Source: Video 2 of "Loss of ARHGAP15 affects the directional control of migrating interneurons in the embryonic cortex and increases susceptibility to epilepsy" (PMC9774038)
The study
The authors use mice lacking ARHGAP15, a protein that switches off the small GTPase RAC1, to ask what it does in inhibitory interneurons of the cerebral cortex, from their migration in the embryo to their function in the adult.

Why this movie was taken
It is the mutant example of a pair; Supplementary Video S1 shows a control GAD67-eGFP neuron. A 300 µm-thick brain slice from an E17.5 Arhgap15 LacZ/LacZ;GAD67-eGFP mouse embryo was kept in culture and filmed with a 20x objective. GABAergic interneurons express eGFP (green). The blue mark and line are a manual track, added by the authors, of the position of the leading process of one radially migrating neuron. Single panel. The methods give one frame every 5 min over about 5 h of recording; this file has only 12 frames, so it is probably an excerpt. No clock or scale bar is visible, and the pial and ventricular sides are not labelled.

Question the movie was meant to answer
What path does the leading process of a radially migrating interneuron follow over time when ARHGAP15 is absent?

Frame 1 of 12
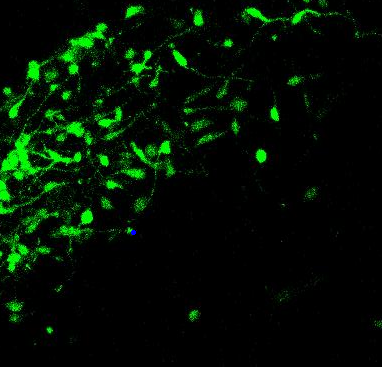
These are GABAergic interneurons in living embryonic cortex, made visible by eGFP under GAD67 control; excitatory neurons, radial glia and progenitors surround them unlabelled, so the dark areas among and beyond them are not empty tissue, although the corner past the crowd's smooth outer edge may lie outside the slice. Interneurons are born in the ventral forebrain, enter the cortex in tangential streams, then turn radially into the cortical wall. From other work, a leading process explores ahead, branching and retracting to choose direction, and the nucleus follows in jumps driven by microtubules and actomyosin. RAC1 promotes the branched actin that drives protrusion at the tip. ARHGAP15 speeds GTP hydrolysis on RAC1, and its loss leaves RAC1 and RAC3 hyperactive and makes hippocampal interneuron migration less directional [PMC5054378], so the tracked tip tests whether steering still works here.

At the start, the mutant cells are still polarised: many have spindle-shaped somata with one or two thin processes, pointing in varied directions, and some processes fork. They are crowded in one region, possibly one of the tangential streams, and sparse beyond it, where a few isolated somata lie. The tracked neuron appears to extend a faint, thin process from an elongated soma at the border of the crowd toward the sparse territory, ending in a small bright swelling, probably its growth cone. One frame cannot show whether it is advancing.

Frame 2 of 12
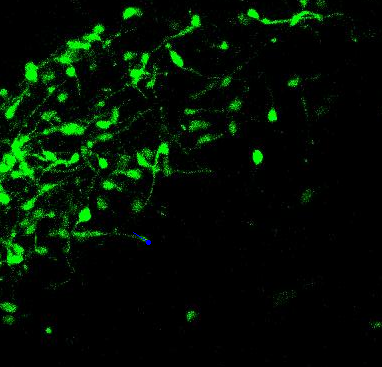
The tracked neuron's leading process advances by roughly a typical soma length, away from the crowd and bending slightly as it goes, so losing ARHGAP15 does not stop this tip from protruding. Actin assembly at the tip is probably outpacing retraction, with microtubules filling in behind. Isolated neurons beyond show only a small shared drift the opposite way, so this advance is real. The process now joins the tip to a long, slender body that has stretched forward. Its nucleus may be following, but a second body just behind suggests two cells overlapped before.

Movement elsewhere is uneven. Inside the crowd's border, one spindle-shaped neuron has lost its long rear end and drawn its soma up to where its process begins, as expected when actomyosin contracts at the rear. Another neuron's long process now fades out well short of its former end, through retraction or by leaving the focal plane. One step cannot reveal a steering defect without the control.

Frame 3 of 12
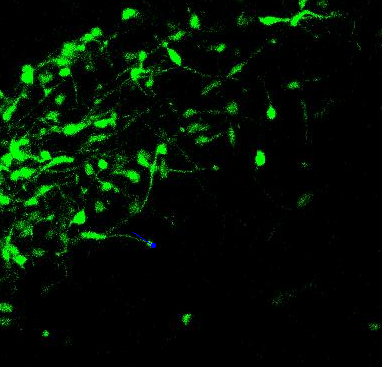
The tracked neuron now looks to be bringing its cell body up behind the tip. Its tip still advances away from the crowd, but by less than half of the previous step, while the tail of the long soma draws in and the body becomes shorter and brighter. Rear actomyosin contraction is the likely cause, though the front of the soma barely moves, so this is compaction more than a full nuclear jump. The faint body behind it is now clearly separate, which supports the earlier idea of two overlapping cells.

Elsewhere the mutant cells do complete jumps. Toward the far edge, a rounded soma has moved by about its own length into the process ahead of it and stretched as it went; another soma has slid about one soma length along its process, toward a small bright swelling, probably that process's tip, which stays where it was. A neuron near the border also pushes out a process ending in a small swelling, probably a growth cone. Extension and soma translocation can therefore both proceed without ARHGAP15, and a soma can advance while the swelling ahead of it holds still; steering remains untested.

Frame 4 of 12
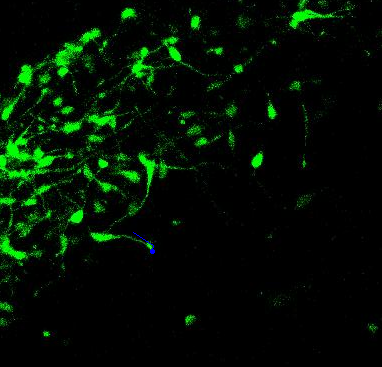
The tracked neuron has switched from advancing its tip to moving its soma. The soma's rear moves forward by roughly a third of its length while its front tapers into a thickened process base, so the compaction seen earlier now looks like the start of translocation. Microtubules pulling from the front and actomyosin squeezing from behind probably share the work. The tip meanwhile gains almost no length. Its track turns sharply, but the swelling itself shifts very little, so this could be a growth cone probing sideways or pausing, and is not yet a committed turn.

At the crowd's border, another mutant neuron completes a larger jump: its soma appears to have moved down its process, which is now thick where it was thin, although a neighbour overlaps it. Near the far edge, a soma has likewise moved up against the neighbour ahead. The small swelling noted earlier on a border neuron's process is no longer visible, suggesting retraction or loss of focus.

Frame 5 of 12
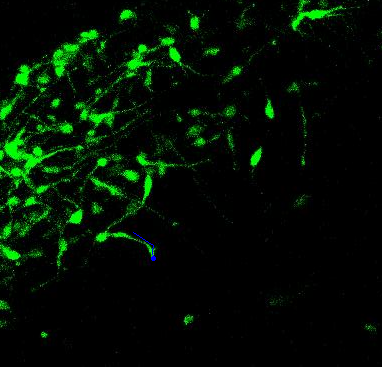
The tracked neuron now turns. Its growth cone advances about half a typical soma length along the new heading, and the end of the process bends with it, so the sideways shift noted earlier was the beginning of a reorientation, with the existing tip steering and no side branch in view. Behind the tip, the cell body divides into a rounded rear part, probably holding the nucleus, and a thicker stretch ahead across a narrow waist. From other work, migrating interneurons form such a swelling, which accompanies the centrosome's forward movement, before the nucleus jumps [PMC11412908]; overlap with a neighbour's process could mimic it. The rear has crept forward only slightly, so no full jump yet.

The border neuron has now separated from its overlapping neighbour, a spindle-shaped soma further along its process, confirming its translocation. At the far edge, another soma slides into a forked process, and a crowded neuron lengthens a thick, swollen-tipped process. These mutant cells can turn and move; whether they do so abnormally needs the control.

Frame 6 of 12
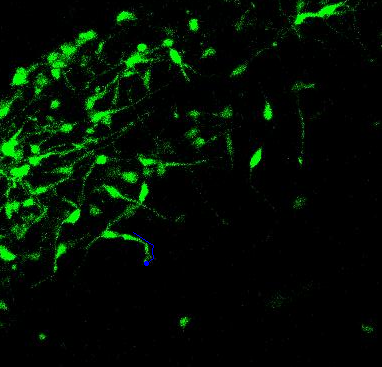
The tracked neuron is now moving its nucleus while its tip swings sideways. The rounded rear soma slides forward by about half its length and stretches into a spindle, and the swelling ahead moves with it, so the process between soma and bend shortens. This coupled advance fits the earlier idea of a centrosome-bearing swelling pulling the nucleus, and makes a neighbour's overlapping process less likely. A thin process now shows behind the soma, probably its trailing process. The growth cone shifts by a third to a half of a typical soma length, curving further the same way, now partly back toward the crowd's side, while the stretch behind it thins.

Nearby, a spindle-shaped neuron draws in its rear and compacts its soma behind a process that now reads as continuous. A forked-process neuron at the far edge moves its soma forward by roughly a soma length. A neuron within the crowd now carries two divergent branches on its leading process, where one was evident, so branching to sample directions also persists without ARHGAP15.

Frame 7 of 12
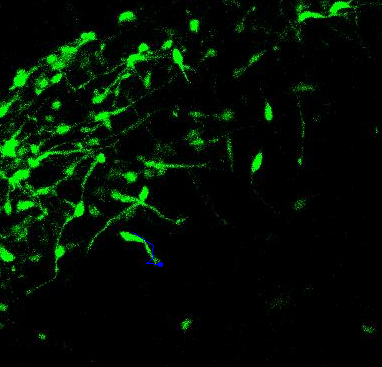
The tracked neuron completes the nuclear jump it was preparing. Its rear soma has run forward about one soma length into the swelling, closing the waist, so the two parts now form a single spindle reaching almost to the bend. This strongly supports the swelling as the staging site for nuclear movement, with rear actomyosin contraction probably supplying much of the push. The tip, meanwhile, reverses its sideways heading: the growth cone swings back away from the crowd, and the hook straightens with little net gain in reach. The inward curve was therefore a probe, not a committed turn. Unstable RAC1 activity could cause such wavering, but so could normal exploration.

The thin process I assigned to this cell's rear stays behind as it departs and joins a neighbour's process, so it was probably never its trailing process.

Toward the far edge, another soma appears to jump along its process, leaving a fainter patch behind; near the border, one stretches into its process base.

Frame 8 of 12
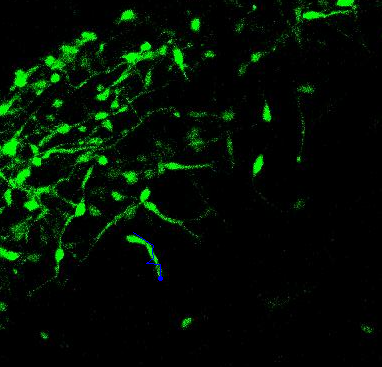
The tracked neuron extends along its outward heading. Its growth cone advances about one typical soma length away from the crowd, its largest outward gain since its first step, and the sideways hook is gone, which supports reading that hook as a discarded probe. The process now forms one smooth arc, and the soma pours into it: the rear creeps forward while the stretch beyond the bend thickens. Tip and body, which mostly took turns before, now move together, probably because a firmly anchored tip lets microtubule pulling and rear contraction draw the soma forward.

Just behind it, another mutant neuron's soma has passed the crossing with its neighbours. The rounded soma still at the crossing is the border neuron that jumped earlier and has since stayed put, and a smaller body remains where the moving soma set out, probably a further cell that had overlapped it. The moving neuron's process reaches further and appears to carry a divergent side branch, although a dim neighbouring process crosses there, so branching and nuclear movement can probably coincide. Near the border, another soma slides into its straight process, whose tip barely advances. Protrusion and translocation are thus still coordinated without ARHGAP15, at least in these cells.

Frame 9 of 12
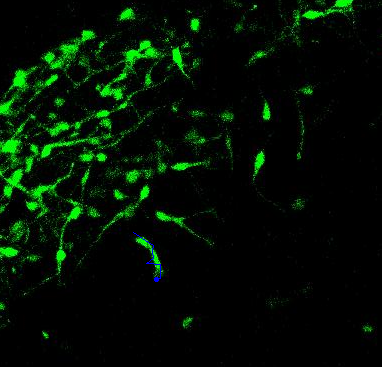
The tracked neuron returns to alternating its movements: the tip pauses while the body catches up. The rear advances by roughly a third to half a soma length, and the stretch beyond the bend thickens almost to the tip, so the soma is passing through the bend into the outward arm and the whole cell shortens. Rear actomyosin contraction is probably still driving this. The growth cone gains almost no reach, but it broadens and now shows faint lobes on both its crowd side and its outer side, so it may be starting to split and to sample two directions. In normal interneurons growth cones regularly divide in this way before one of the two branches is lost [PMC11412908].

The mutant neuron just behind moves about one soma length clear of the crossing, while the border neuron's rounded soma stays there. Its own soma now sits close to the fork with both branches still extended, one reaching further outward, so the nucleus approached before either branch was withdrawn. Near the border, another soma slides along its process without its tip advancing, while a crowded neuron lengthens a branch. Protrusion and soma movement both persist without ARHGAP15.

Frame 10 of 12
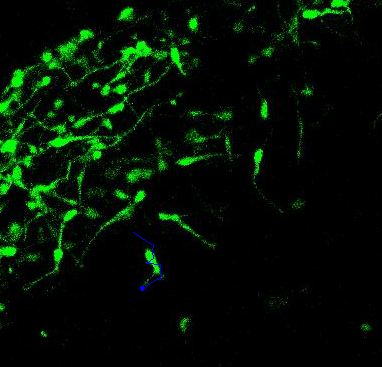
The tracked neuron turns sharply again: it sends a thin, faint process about one soma length to the crowd's side of its former heading, while its cell body follows through the earlier bend. The rear advances by about a soma length, and a slight waist separates it from the stretch ahead, perhaps a new swelling forming before the next nuclear jump. A faint stub persists on the outer side near the old tip, so the broadened growth cone has probably split: its crowd-side lobe grew into the new process and its outer lobe stayed behind. Unlike the earlier tip bending, this looks like a choice between paired branches, and it supports renewed probing.

Two other mutant neurons seem to resolve forks. The one just behind keeps and thickens its outward branch while its side branch all but disappears; another near the border strengthens an angled branch as its short straight one disappears. Retraction or loss of focus could explain either case. Branch choice can therefore apparently still occur without ARHGAP15. In the crowd, a soma jumps about its own length into its thick process.

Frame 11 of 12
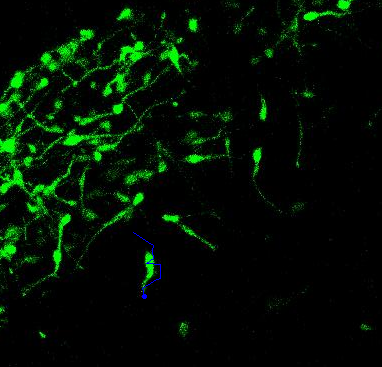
The tracked neuron now commits its body to the new branch. The faint process from the last frame thickens and joins the front of the cell in an almost straight line, while the arm that led to the old tip and its leftover stub disappear. This strengthens the view that the turn was a choice between two branches, probably as microtubules and cytoplasm filled the new one and the old one was withdrawn. The tip then bends outward again and advances by about half a soma length, so the sideways excursion did not become a turn back to the crowd. The rear barely moves: the cell is redirecting its front before another nuclear advance.

Within the crowd, one large soma slides more than half its length into its thick process, and another moves into a long curved one. A third, previously spindle-shaped, rounds up with little net advance, probably through rear contraction. The neuron just behind shows a faint trace of its side branch again, so that branch's disappearance may have been partly a matter of focus. Translocation thus continues without ARHGAP15, and branch selection appears to; whether the winding path is abnormal needs the control.

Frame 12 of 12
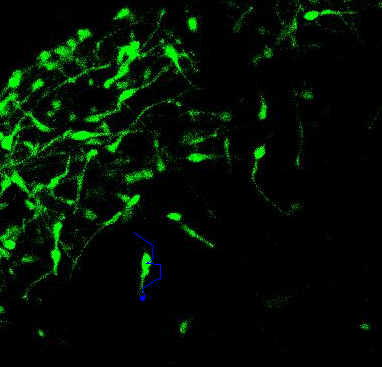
The tracked neuron pauses and straightens. Its tip shifts little more than the slight drift of nearby cells and its soma gains little, but the body realigns into a spindle running straight into the new branch. The redirected front is therefore holding, probably with microtubules aligned along it, though no nuclear jump follows before the excerpt ends.

The pause is not shared by all cells. In the crowd, a rounded soma, probably the one that rounded up last time, springs about one soma length into its long process and stretches, so that rounding may be loading before a jump. A large soma slides further into its thick process, and one near the border advances. The neuron just behind the tracked cell also holds its tip, while its body now divides into a compact rear soma and a brighter spindle-shaped stretch ahead across a thin, faint waist. This resembles the swelling that came before the tracked cell's own jump, although two overlapping cells remain possible.

Overall, the tracked tip's net displacement is roughly six-tenths of its winding path: persistent outward progress with repeated sideways probing. Without ARHGAP15, protrusion and translocation continue, and branch choice probably does; only the control can show whether this winding is excessive.

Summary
Migrating interneurons extend a leading process, then pull the nucleus into it. RAC1 drives protrusion at the tip; actomyosin and microtubules, inferred here, probably move the nucleus. ARHGAP15-null neurons still did both. Times assume 5 min per frame, which this file does not confirm; if a compact soma is about 10 µm, that interval gives a net tip speed near 50 µm/h, close to published interneuron speeds (mean about 55 µm/h, PMC7642122), so it is plausible. The tracked tip advanced strongly away from the crowd by frame 2 (5 min), then slowed as its soma compacted and moved (frames 3–4, 10–15 min). The tip curved toward the crowd's side (frames 5–6, 20–25 min), with a swelling ahead of the soma. It then swung back as the soma filled that swelling (frame 7, 30 min). Tip and soma advanced together (frame 8, 35 min), the tip paused and its growth cone broadened into two faint lobes (frame 9, 40 min), and a new process, probably the crowd-side branch of that split, grew out (frame 10, 45 min). The body entered it (frame 11, 50 min) and straightened without another jump (frame 12, 55 min). Other neurons jumped, branched or stalled at different moments, and some branches faded, through retraction or focus.

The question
The leading tip follows a winding path, with persistent progress away from the crowd broken by repeated sideways excursions. It sets out obliquely (frames 1–2), curves toward the crowd's side and swings back (frames 5–7), advances outward (frame 8), swings across again (frame 10), then bends outward (frame 11) and nearly stops (frame 12). Net displacement is about 0.63 of the path (0.59 after correcting for drift). In the paired control movie (Supplementary Video S1) the tracked tip covers nearly the same path length in fewer frames and keeps about 0.88 of it as net displacement (roughly 0.83 with an approximate drift correction), with smaller kinks; any 10-frame stretch of the mutant track gives 0.60–0.66. This is the direction expected if ARHGAP15 helps keep migration directional, as reported for hippocampal interneurons (PMC5054378). It is still one hand-tracked cell per genotype in different surroundings, so it illustrates a difference and does not establish one, and without pial or ventricular labels the radial heading cannot be checked.

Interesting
1. The soma cuts across the tip's detour. By frame 12 it lies on the crowd's side of the outward bulge traced in frames 7–9. The nucleus may follow the current process and not the tip's history. The control soma also passes inside its track's early kink, so this is probably not specific to the mutant. Fairly sure for this cell; test by tracking nucleus, centrosome and tip together in both genotypes.

2. A process can thicken without its soma following. An isolated neuron beyond the crowd, rounded in frame 1, already has a very faint curved process in the opening frames; by frames 10–12 that process is much brighter, thick at its base, and reaches a faint distant soma, while its own soma does not move into it. This may be a swelling forming before a jump or the process coming into focus, so it is weak evidence for excess protrusion. Moderately sure of the early process; test with volumetric imaging and a RAC1 sensor, with controls.

3. The late turn looks like growth-cone splitting. The tip broadens into two lobes in frame 9, the crowd-side one becomes the new process in frame 10, and the outer stub is gone in frame 11. Normal interneurons also split growth cones and lose one branch (PMC11412908), so the split itself need not be a defect. Moderately sure; test at shorter intervals with a membrane label in both genotypes.

4. Rounding may load a jump. A crowded soma rounds in frame 11, and probably the same soma springs forward in frame 12. This could reflect rear contraction. Low confidence, because cell identity is uncertain; test with sparse labelling, a myosin reporter and blebbistatin.

